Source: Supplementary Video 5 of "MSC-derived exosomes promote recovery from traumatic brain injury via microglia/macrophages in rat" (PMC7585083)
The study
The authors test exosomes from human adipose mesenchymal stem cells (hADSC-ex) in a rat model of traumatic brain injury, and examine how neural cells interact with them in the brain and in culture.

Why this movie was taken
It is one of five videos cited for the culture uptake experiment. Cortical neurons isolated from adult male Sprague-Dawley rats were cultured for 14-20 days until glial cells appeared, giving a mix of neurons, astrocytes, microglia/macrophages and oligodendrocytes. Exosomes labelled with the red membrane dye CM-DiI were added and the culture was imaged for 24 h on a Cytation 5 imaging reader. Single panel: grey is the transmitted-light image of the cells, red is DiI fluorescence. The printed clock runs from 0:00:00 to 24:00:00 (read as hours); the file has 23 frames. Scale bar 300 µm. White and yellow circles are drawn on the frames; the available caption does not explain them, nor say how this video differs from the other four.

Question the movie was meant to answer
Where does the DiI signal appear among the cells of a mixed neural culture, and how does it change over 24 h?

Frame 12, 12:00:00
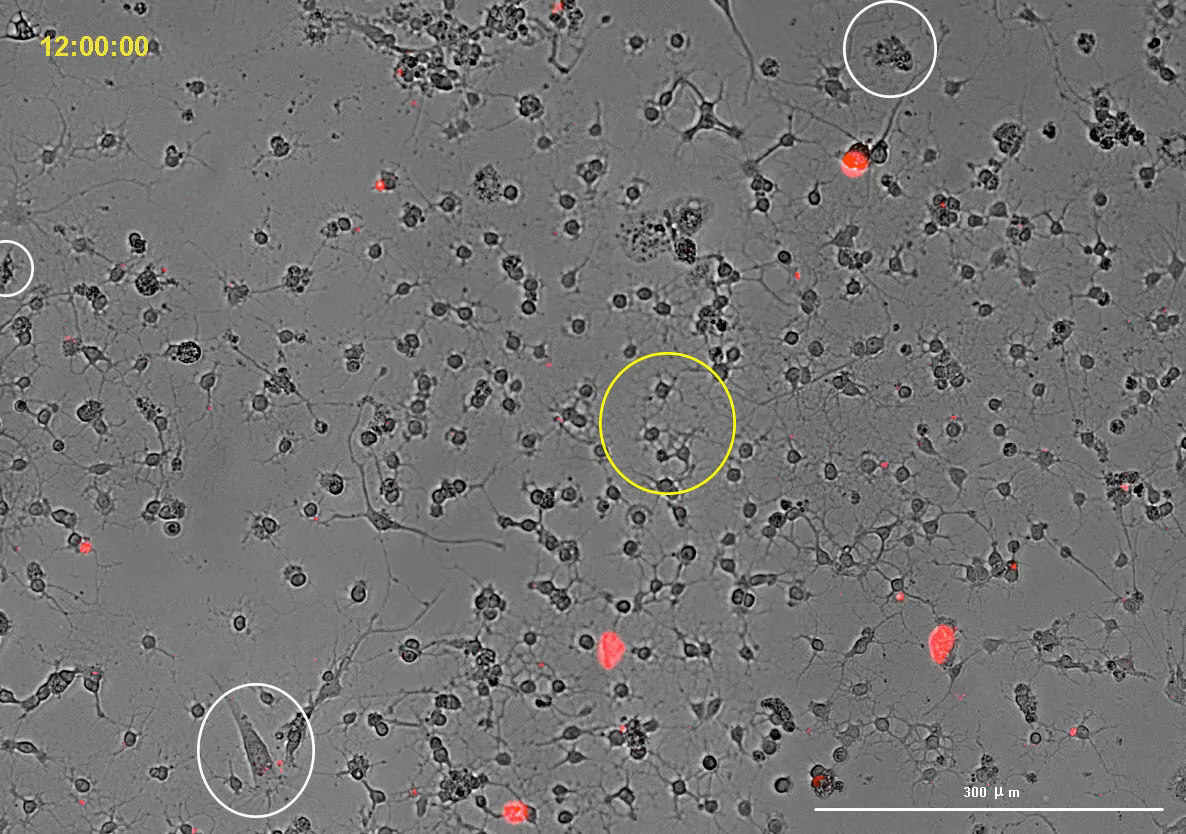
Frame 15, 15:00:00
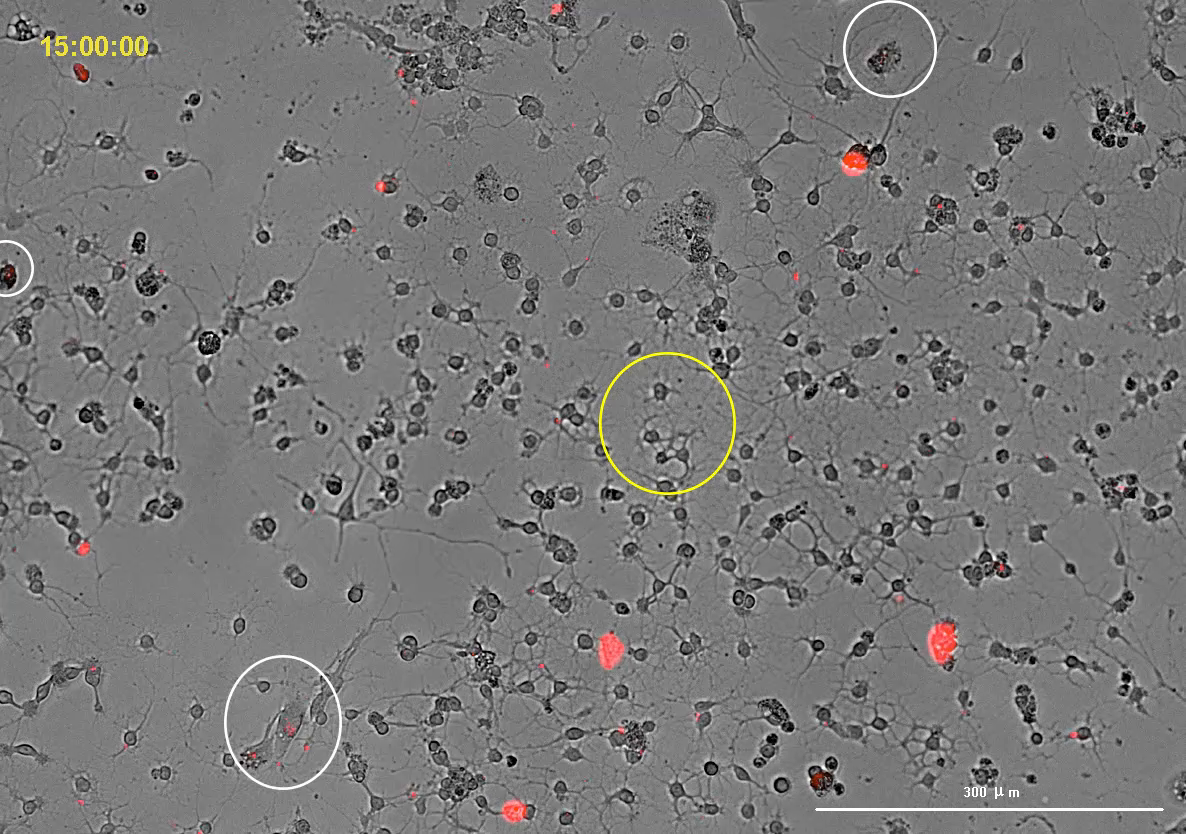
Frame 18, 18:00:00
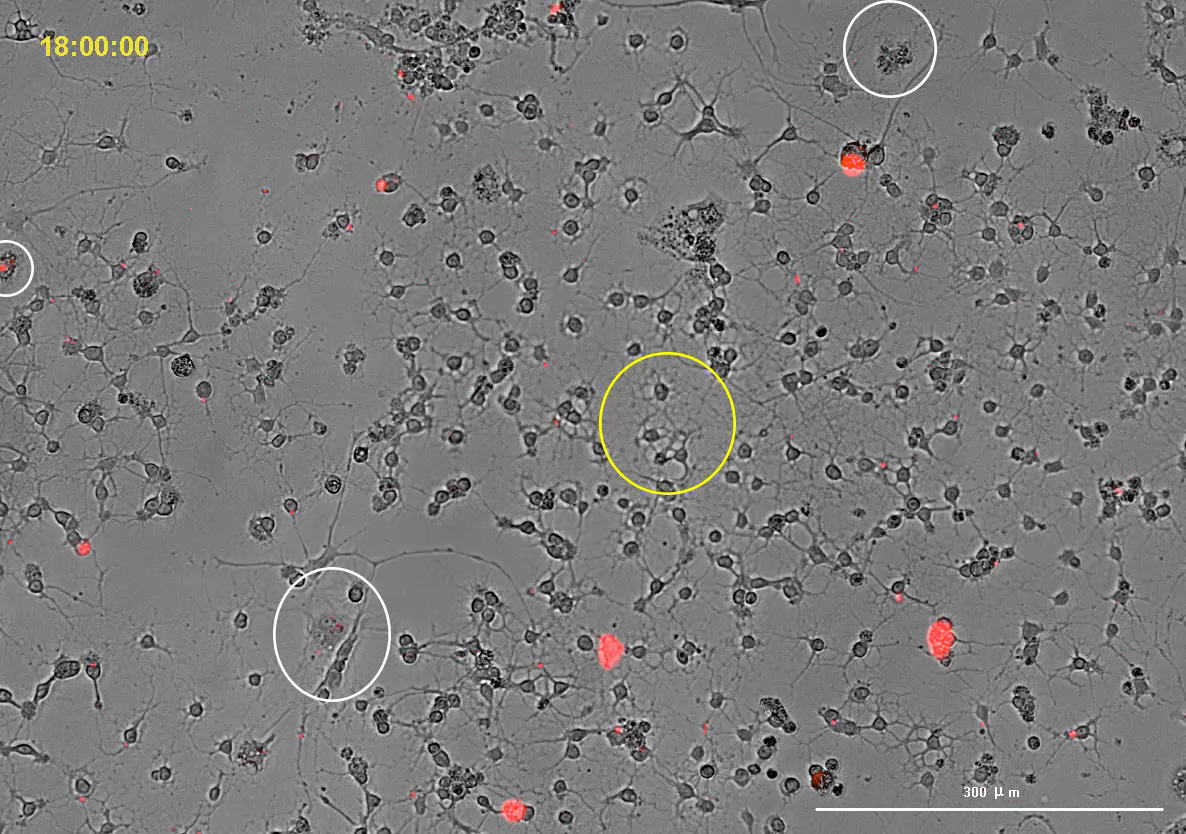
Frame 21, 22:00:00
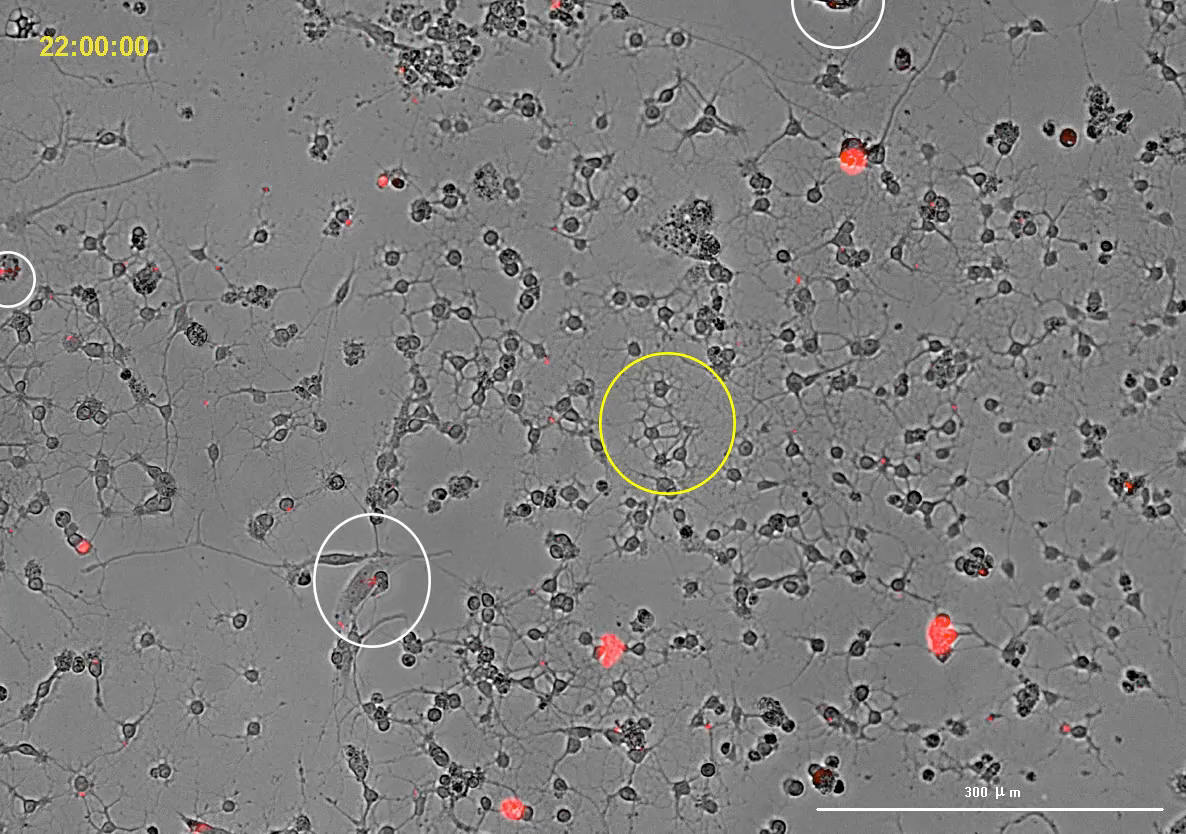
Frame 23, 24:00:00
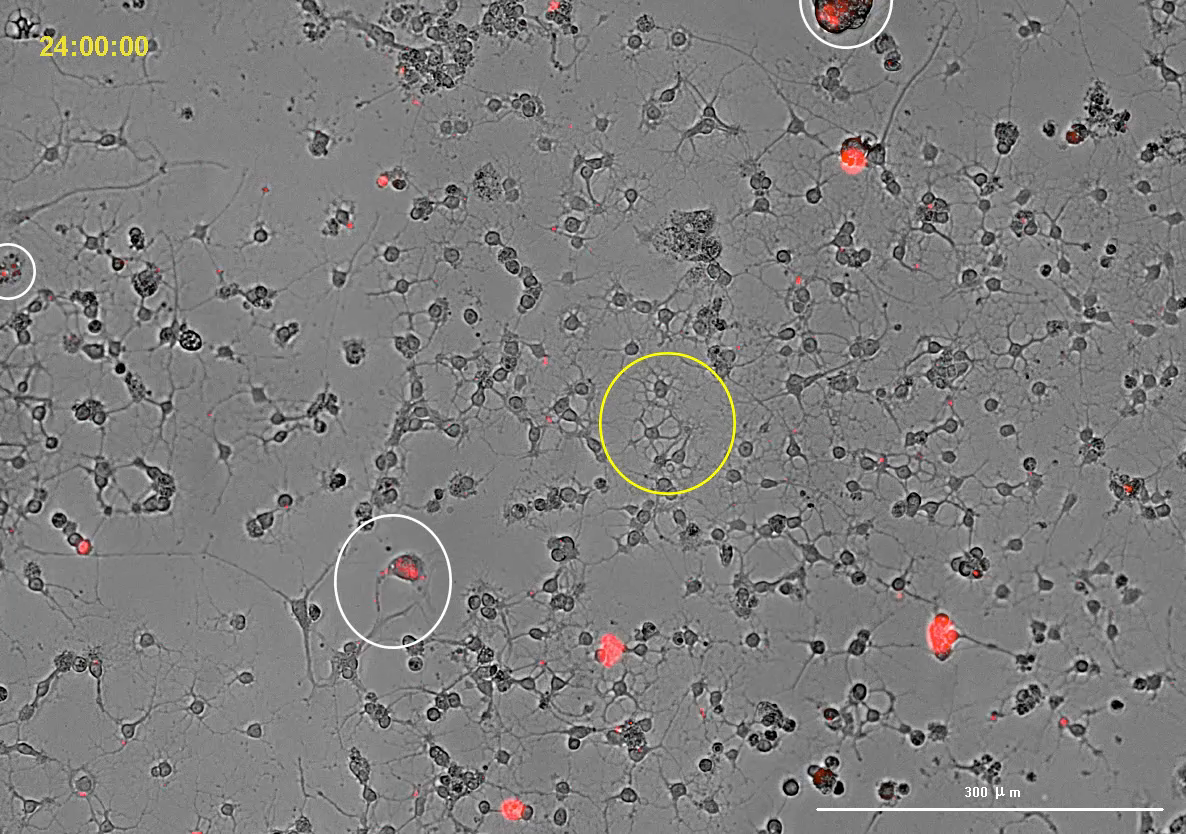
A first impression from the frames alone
A phagocyte-like cell may load second-hand, by engulfing a dye-bearing body. The frames show the circled cell touching a small rounded body at clock 21. The body has its own DiI spot by clock 22. DiI forms a crescent around it at clock 23, and by clock 24 it is no longer separate. The displayed signal in the compact cell rises about fourfold over the last two hours. Phagocytes are known to engulf dying cells through a cup. The inference is that some exosome dye reaches them inside or on another cell rather than by direct vesicle uptake, which would change how late uptake is read.

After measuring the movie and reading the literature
Cell seems to swallow neighbour; dye source unresolved
In one cell in one movie, a crawling glia-like cell appears to swallow a small round neighbour while brightening about fivefold, but the neighbour showed only about 3% of the dye gained, so swallowing it does not visibly explain the brightening.

Three tests this claim needs cannot be run on this movie: depth stacks to show the body is inside, markers for the two cells, and raw red intensities below the display cut-off. The one test that can be run, a dye budget before and after contact, came out against second-hand loading as the visible source.

What is seen is one event. The lower circled cell is motile, flat and granular, glia-like in shape. Its neighbour is a round cell about 13 um across with short processes, nearly still from frame 3 to 20, so it is a resident cell and not passing debris. At clock 21 the crawling cell reaches it, with a small dark bead between them. At clock 22 it is pressed into the cell's edge, at clock 23 a ring lies inside the cell outline with a red crescent, and at clock 24 no separate neighbour remains. Engulfment is the likeliest reading, about 60%; overlap in depth, or a ring that is the cell's own nucleus, is not excluded.

The brightening is real: 6,304, 8,411, 22,730, 35,206 over four frames, while large stationary red objects hold within about 15%.

The two are poorly linked. The neighbour had no displayed red in 8 of 8 earlier frames measured, then one speck of 538 and 938 units, about 3% of the gain. The cell itself had carried a red cluster for about ten hours, and this faces the body at clock 21-22, so the crescent may be the cell's own vesicles (inference).

The source of the gain remains open. Direct uptake happens: in Video 2 one cell takes in a free clump of 21,374 units, still reading 16,172 inside, and later climbs to 55,846 with no swallowed cell noticed. But no free clump of the needed size lay near our cell. Rounding may unmask dye: 0 to 10,295 in one Video 3 cell, and 60 to 5,417 to 0 at the upper circled position. Yet the lower cell itself was compact at frames 3, 7 and 16 without brightening, and the upper position was compact with 296 and 0 units at frames 21-22. Rounding alone is therefore not enough.

No clear repeat was found in four other movies, sampled and not searched fully; Video 3 holds one ambiguous case. The paper reports only that microglia gain most DiI. Phagocytes gaining a label by eating neurons is known for tau, and lipophilic dye can mislead. What would be new, exosome dye acquired this way, is not demonstrated here.

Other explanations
1. Second-hand loading as the main dye source (about 10%). For: timing; a speck on or beside the body at frames 19-20; crescent round the ring; no other large source seen. Against: 0 signal to frame 18, then 938 against a gain of about 28,900. It needs most of the body's dye to be below the display cut-off, or outside the mask.
2. Overlap in z or mere covering (about 25%). For: single plane, movie ends one hour later, faint ring persists at frame 23. Against: the body is deformed and shifted from a spot it held for about 18 h, and does not re-emerge.
3. The frame-22 ring is the cell's own nucleus or a vacuole (about 20%, overlaps 2). No nuclear label. Against: size and position close to the frame-21 body.
4. Direct uptake from the medium (open). For: in Video 2 a free red clump (21,374) is taken in by a cell (19,205 at contact; 16,172 inside). Against: no free clump near this cell was large enough; the whole 200 px window holds 6,046-10,521 at frames 18-21. One arriving within an hour gap is not excluded.
5. Rounding or display cut-off (open; partial at best, see counts in best_explanation).
6. Global gain change: rejected by large stationary objects.

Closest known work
Nearest, opened in part: PMC6161320. Primary microglia or BV2 cells phagocytose living neurons and take in pre-labelled tau inclusions. Same: a phagocyte acquires a label by eating a neuron. Differs: neuronal tau stain, with transfer demonstrated. What is left as new here: only the untested idea that exosome dye travels the same way.
PMC5699187, opened in part: lipophilic dyes label any lipid structure and protein-rich fractions also transfer dye. Same: dye is not proof of vesicle uptake. Differs: no cell eating.
Seen only as abstract openings, not opened: PMC3312890 (astrocytes engulf dead cells in culture, time-lapse; the eater here need not be microglia), PMC4553390 and PMC9674339 (microglia engulf dying neurons in zebrafish, live), PMC8144839 (macrophages take in MSC apoptotic vesicles).
Three searches returned no paper on indirect exosome-dye transfer by eating a recipient cell; this covers only titles and abstracts in the open collection.

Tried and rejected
Drift and global gain change rejected. The first hand-placed stationary boxes were off target and were replaced by automatic blobs. Texture-based cell area did not separate spread from round, so shape is judged by eye and a rounding-brightness relation was not established. Video 3 oval cell: 17,386 (frame 9) to 49,765 (frame 10) with round bodies touching at frames 8-9 and a ring at the edge in frames 11-12, falling to 38,026; bodies remain nearby and the ring may be external, so not counted as a repeat; its pre-contact body dye was not measured. In Video 2, other red cells pass near the rising cell and hourly gaps could hide a second pickup.

